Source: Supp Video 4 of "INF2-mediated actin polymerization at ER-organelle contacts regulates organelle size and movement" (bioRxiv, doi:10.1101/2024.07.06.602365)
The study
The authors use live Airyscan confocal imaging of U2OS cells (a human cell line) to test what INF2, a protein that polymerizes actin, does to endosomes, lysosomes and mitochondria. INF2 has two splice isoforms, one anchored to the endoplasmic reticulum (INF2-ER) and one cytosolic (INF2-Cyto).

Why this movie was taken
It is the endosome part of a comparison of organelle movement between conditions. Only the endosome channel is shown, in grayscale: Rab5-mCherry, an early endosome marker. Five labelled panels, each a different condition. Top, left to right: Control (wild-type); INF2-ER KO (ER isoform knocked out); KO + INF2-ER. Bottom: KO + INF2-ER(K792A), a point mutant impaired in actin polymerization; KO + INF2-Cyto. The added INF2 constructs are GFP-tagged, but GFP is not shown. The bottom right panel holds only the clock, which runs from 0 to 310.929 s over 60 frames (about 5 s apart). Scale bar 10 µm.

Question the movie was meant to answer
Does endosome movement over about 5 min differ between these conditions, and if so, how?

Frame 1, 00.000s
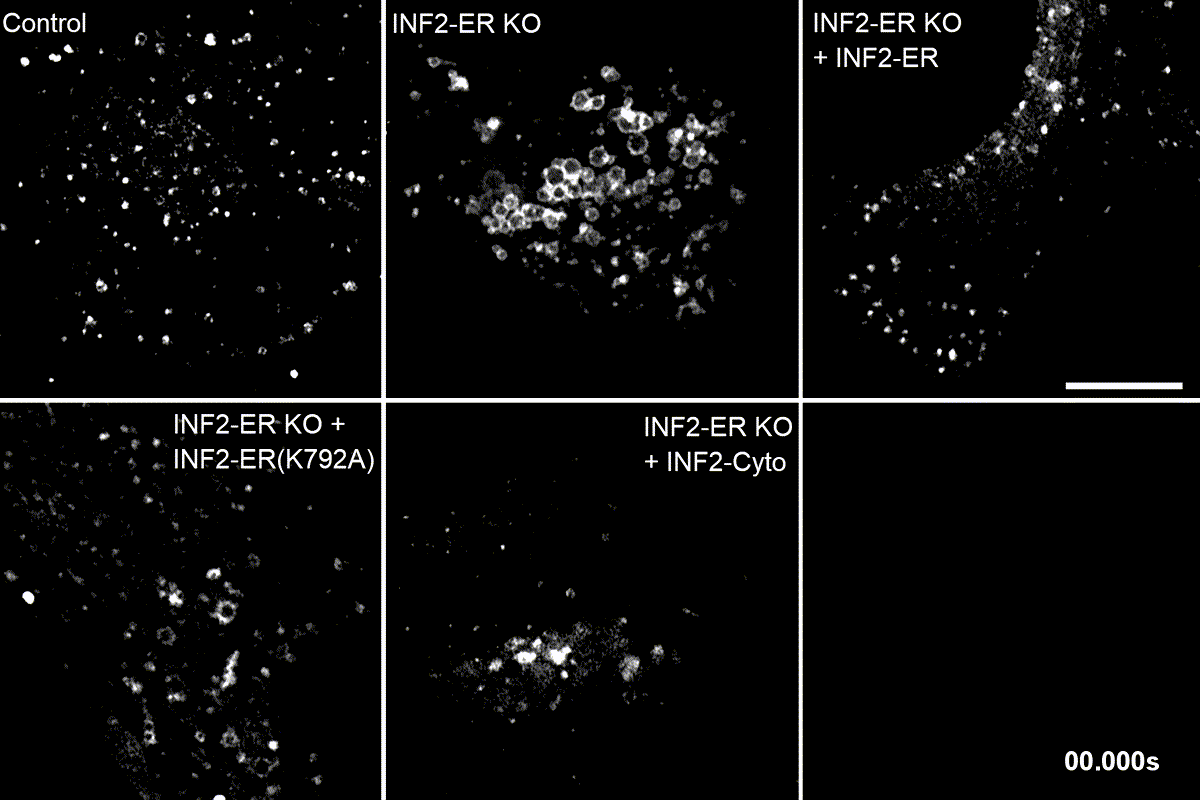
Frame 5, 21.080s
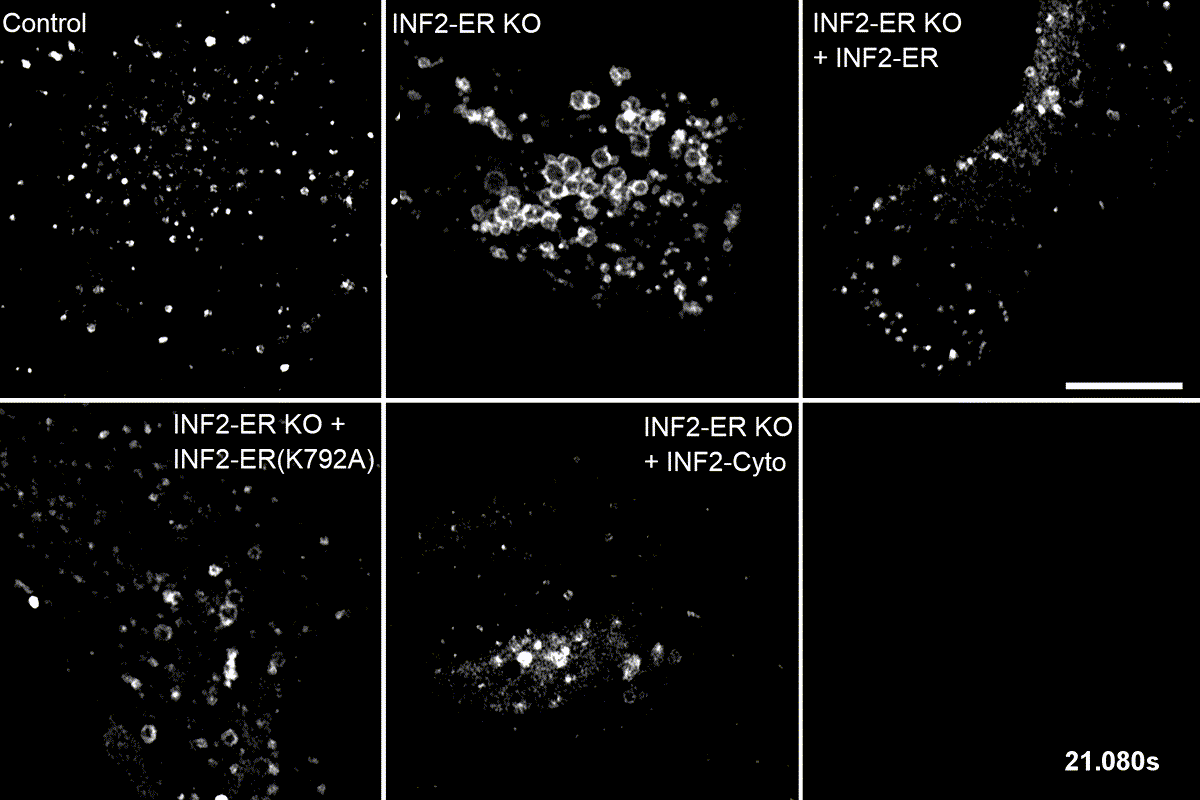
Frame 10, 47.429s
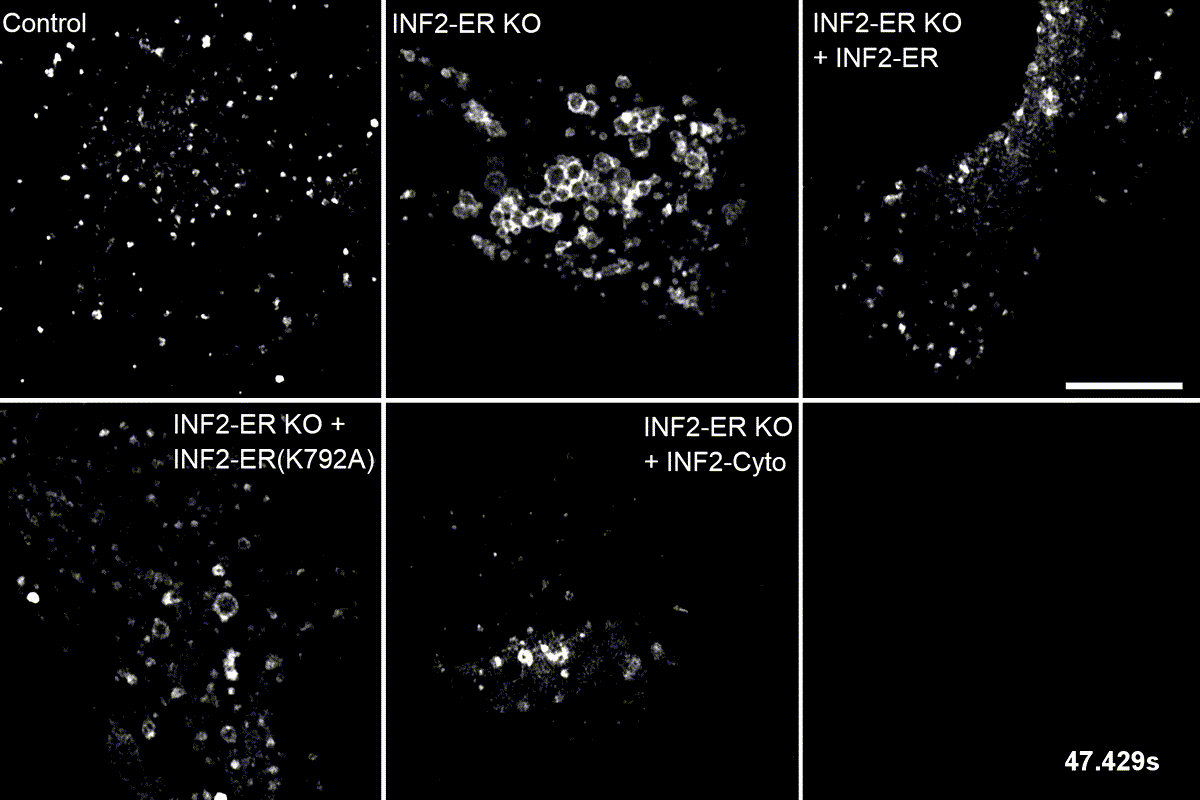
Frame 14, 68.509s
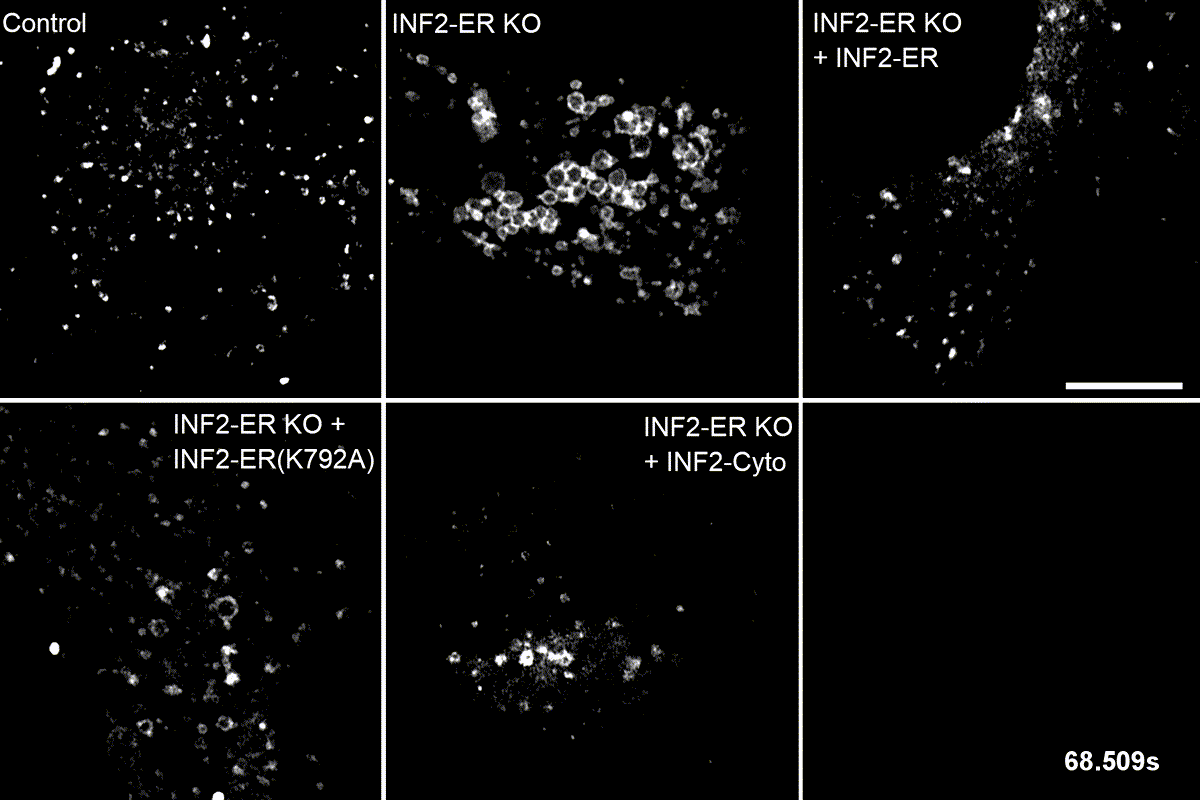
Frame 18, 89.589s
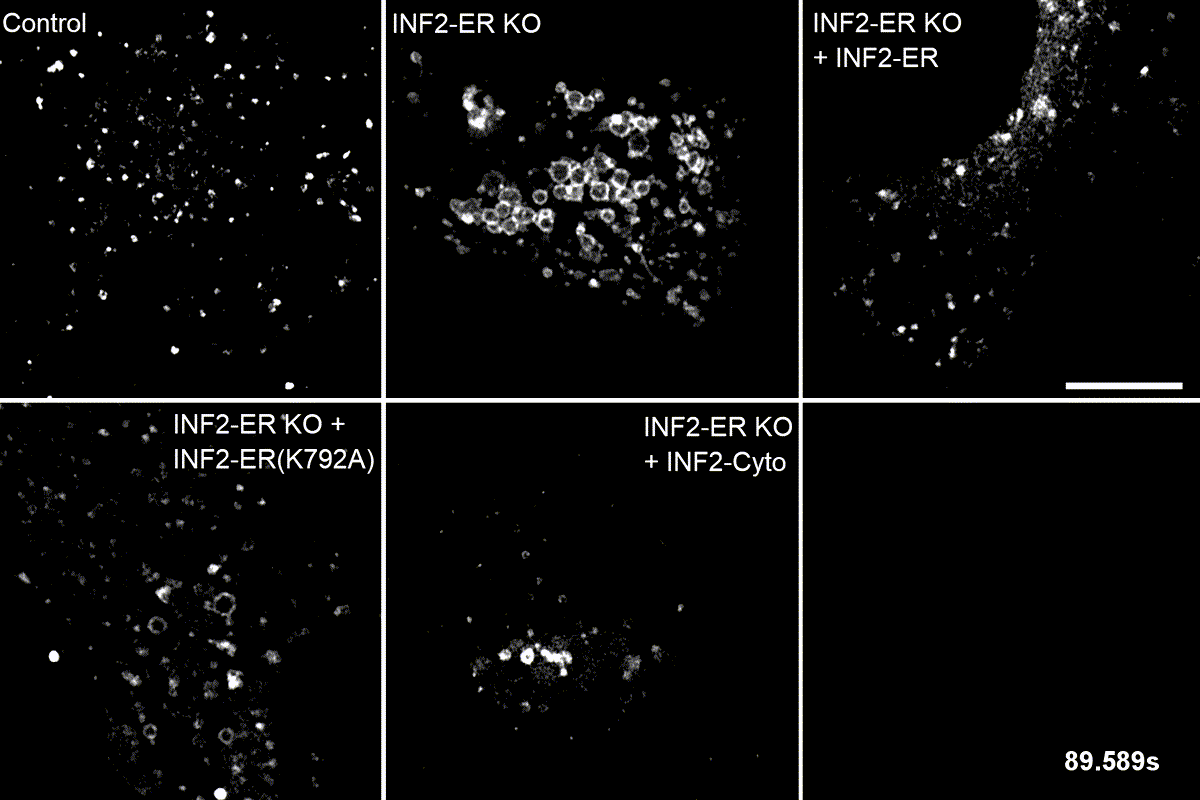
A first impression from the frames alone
Foam-like packing of swollen endosomes that dock, swap neighbours and do not visibly fuse. Seen: rings 1-2 µm across press together, separate and re-dock for 311 s, and distinct outlines persist. Known: Rab5 and its tethers normally lead docked early endosomes towards homotypic fusion. Inference: tethering and complete fusion may be uncoupled here, with an arrest after docking, or with kiss-and-run contacts that a membrane marker cannot show. That does not fit easily with simple excess fusion as the continuing cause of swelling, so failed export or fluid gain deserves a test.

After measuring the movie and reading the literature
Swollen endosomes stay packed without visibly merging
In one human cell lacking the ER form of INF2, about forty swollen early endosomes stayed crowded together for five minutes with no merger we could confirm, but the movie is too short and coarse to say that fusion is blocked.

The question was whether swollen early endosomes in the INF2-ER knockout cell dock without fusing, and whether that says why they swell. The deciding tests (content mixing, tether imaging, matched Rab5 expression, a second knockout cell) cannot be run here. Only one cell was counted.

The packing is real in that cell. About 41 rings, typically 1 µm across at the rim, are detected in every frame, against none in the control and four to five in K792A and INF2-Cyto crops. The detector includes some gaps and misses some rings. Of 138 touching pairs, 65 span over a minute, 26 over two minutes, and one the whole recording. Ring number and diameter do not change measurably.

Swapping is unresolved. In 49 of 138 pairs the partners later score as apart, and 37 part and return, as the reader described, but tracking errors can mimic this. Among 27 long tracks, contact retention is nearly flat, 83% at 5 s and 77% at 126 s, which suggests flicker on a stable raft, with a bias towards stable neighbours.

None of four merger candidates was convincing by eye, while 14 of 24 synthetic mergers were recovered. The real search used a tighter size limit than the control, so the inferred limit of about five missed mergers is optimistic. That limit matters. The authors' fission rates are about 0.6 per minute in control and 0.35 in knockout, a non-significant trend. If only fission fell, one or two surplus mergers are expected here. Seeing none fits failed fission and gives no support for uncoupling of tethering and fusion.

A fusion defect remains possible but weak. In yolk sac endoderm cytochalasin D slows and reduces late-endosome fusion, the nearest precedent. In HeLa cells, less actin enlarges early endosomes, interpreted as more fusion. The K792A cell, also impaired in INF2 actin assembly, has no docked pairs. Shared walls are about 1.27 times a free rim, with 21% of pairs below 1 and a quarter of samples saturated, so hemifusion is neither shown nor excluded.

Rab5 level and cell choice are the main confounders. Active Rab5 gives enlarged spherical endosomes, and the knockout cell in Fig. 2 is tubular. None of four other movies opened holds a knockout Rab5 cell.

The paper reports enlargement and tracks these endosomes; clustering, contact time and fusion were not measured in what I read. Supp. Fig. 5, on mobility in this experiment, was not opened. What is new is small: contact times in one cell.

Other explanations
1. Rab5-mCherry expression level or cell choice (about 0.2 as main cause of the foam; can coexist with the best explanation). FOR: active Rab5 gives enlarged spherical endosomes (PMC3673817); the KO endosome cell in Fig. 2 is tubular, not foamy; the K792A cell, also without working ER-INF2 actin, shows 0 contact pairs. AGAINST: the KO area increase is reversed by INF2-ER, 12 cells per condition. Expression per cell is not measured.

2. Docking with arrested or slowed fusion after loss of INF2 actin (about 0.07). FOR: contacts last minutes; cytochalasin D lowers and slows homotypic late-endosome fusion in yolk sac endoderm; INF2-Cyto has one pair in contact for 38 frames. AGAINST: K792A has 0 contact pairs; latrunculin A and ARP2 loss enlarge early endosomes in HeLa cells, read there as more fusion. Needed test, content mixing, cannot be run.

3. Stable hemifusion diaphragms (about 0.03). FOR: 21% of pairs have shared walls no brighter than free rims. AGAINST: median ratio 1.27; saturation and out-of-plane contacts make it unreliable. Needs electron tomography.

4. Kiss-and-run exchange: invisible with a membrane marker; untested.

5. Optical overlap only: unlikely for the long pairs, whose flat shared walls persist over many frames; it may explain brief contacts.

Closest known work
NEAREST, opened in passages: PMC11498936, live late-endosome fusion in yolk sac endoderm, complete in about 32 s, reduced and slowed by cytochalasin D. Same: large endosomes and actin loss, followed live. Differs: late endosomes, drug, fusion actually seen.
PMC11245118 (source; passages): same cells and enlargement; no docking or fusion measurement in what I read.
PMC8654373 (passages): latrunculin A or ARP2 loss makes RAB5 endosomes larger and fewer. Differs: no INF2, no docked foam in the passages read.
PMC3673817 (passages): EEA1 overexpression clusters and fuses endosomes; active Rab5 gives enlarged spherical ones. Differs: cause.
PMC12085569 (passages): long-lived hemifused vesicles and docked endosomes by cryo-electron tomography; vesicles under 400 nm.
PMC9359993 (search abstract only): kiss-and-run of Rab5 vesicles. PMC8610251 (search abstract only): enlargement from fusion/fission imbalance.
LEFT AS NEW: only the minute-scale contact times of swollen Rab5 rings in one INF2-ER KO cell.

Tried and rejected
The first ring detector also picked up gaps and the text label; its 81 rings per frame and touching fractions were discarded. Checks gave no usable result (error; no output). A possible merger of a docked doublet, oval in frame 48, shows two lumens again by frames 50-52; I read it as rotation, but a brief fusion and re-division is not excluded. Wall brightness as a hemifusion test was set aside because 24% of samples are saturated. The control panel cannot serve as a contact control, since it has no resolvable rings. The K792A and Cyto crops hold few rings, so their contact counts are weak comparisons.

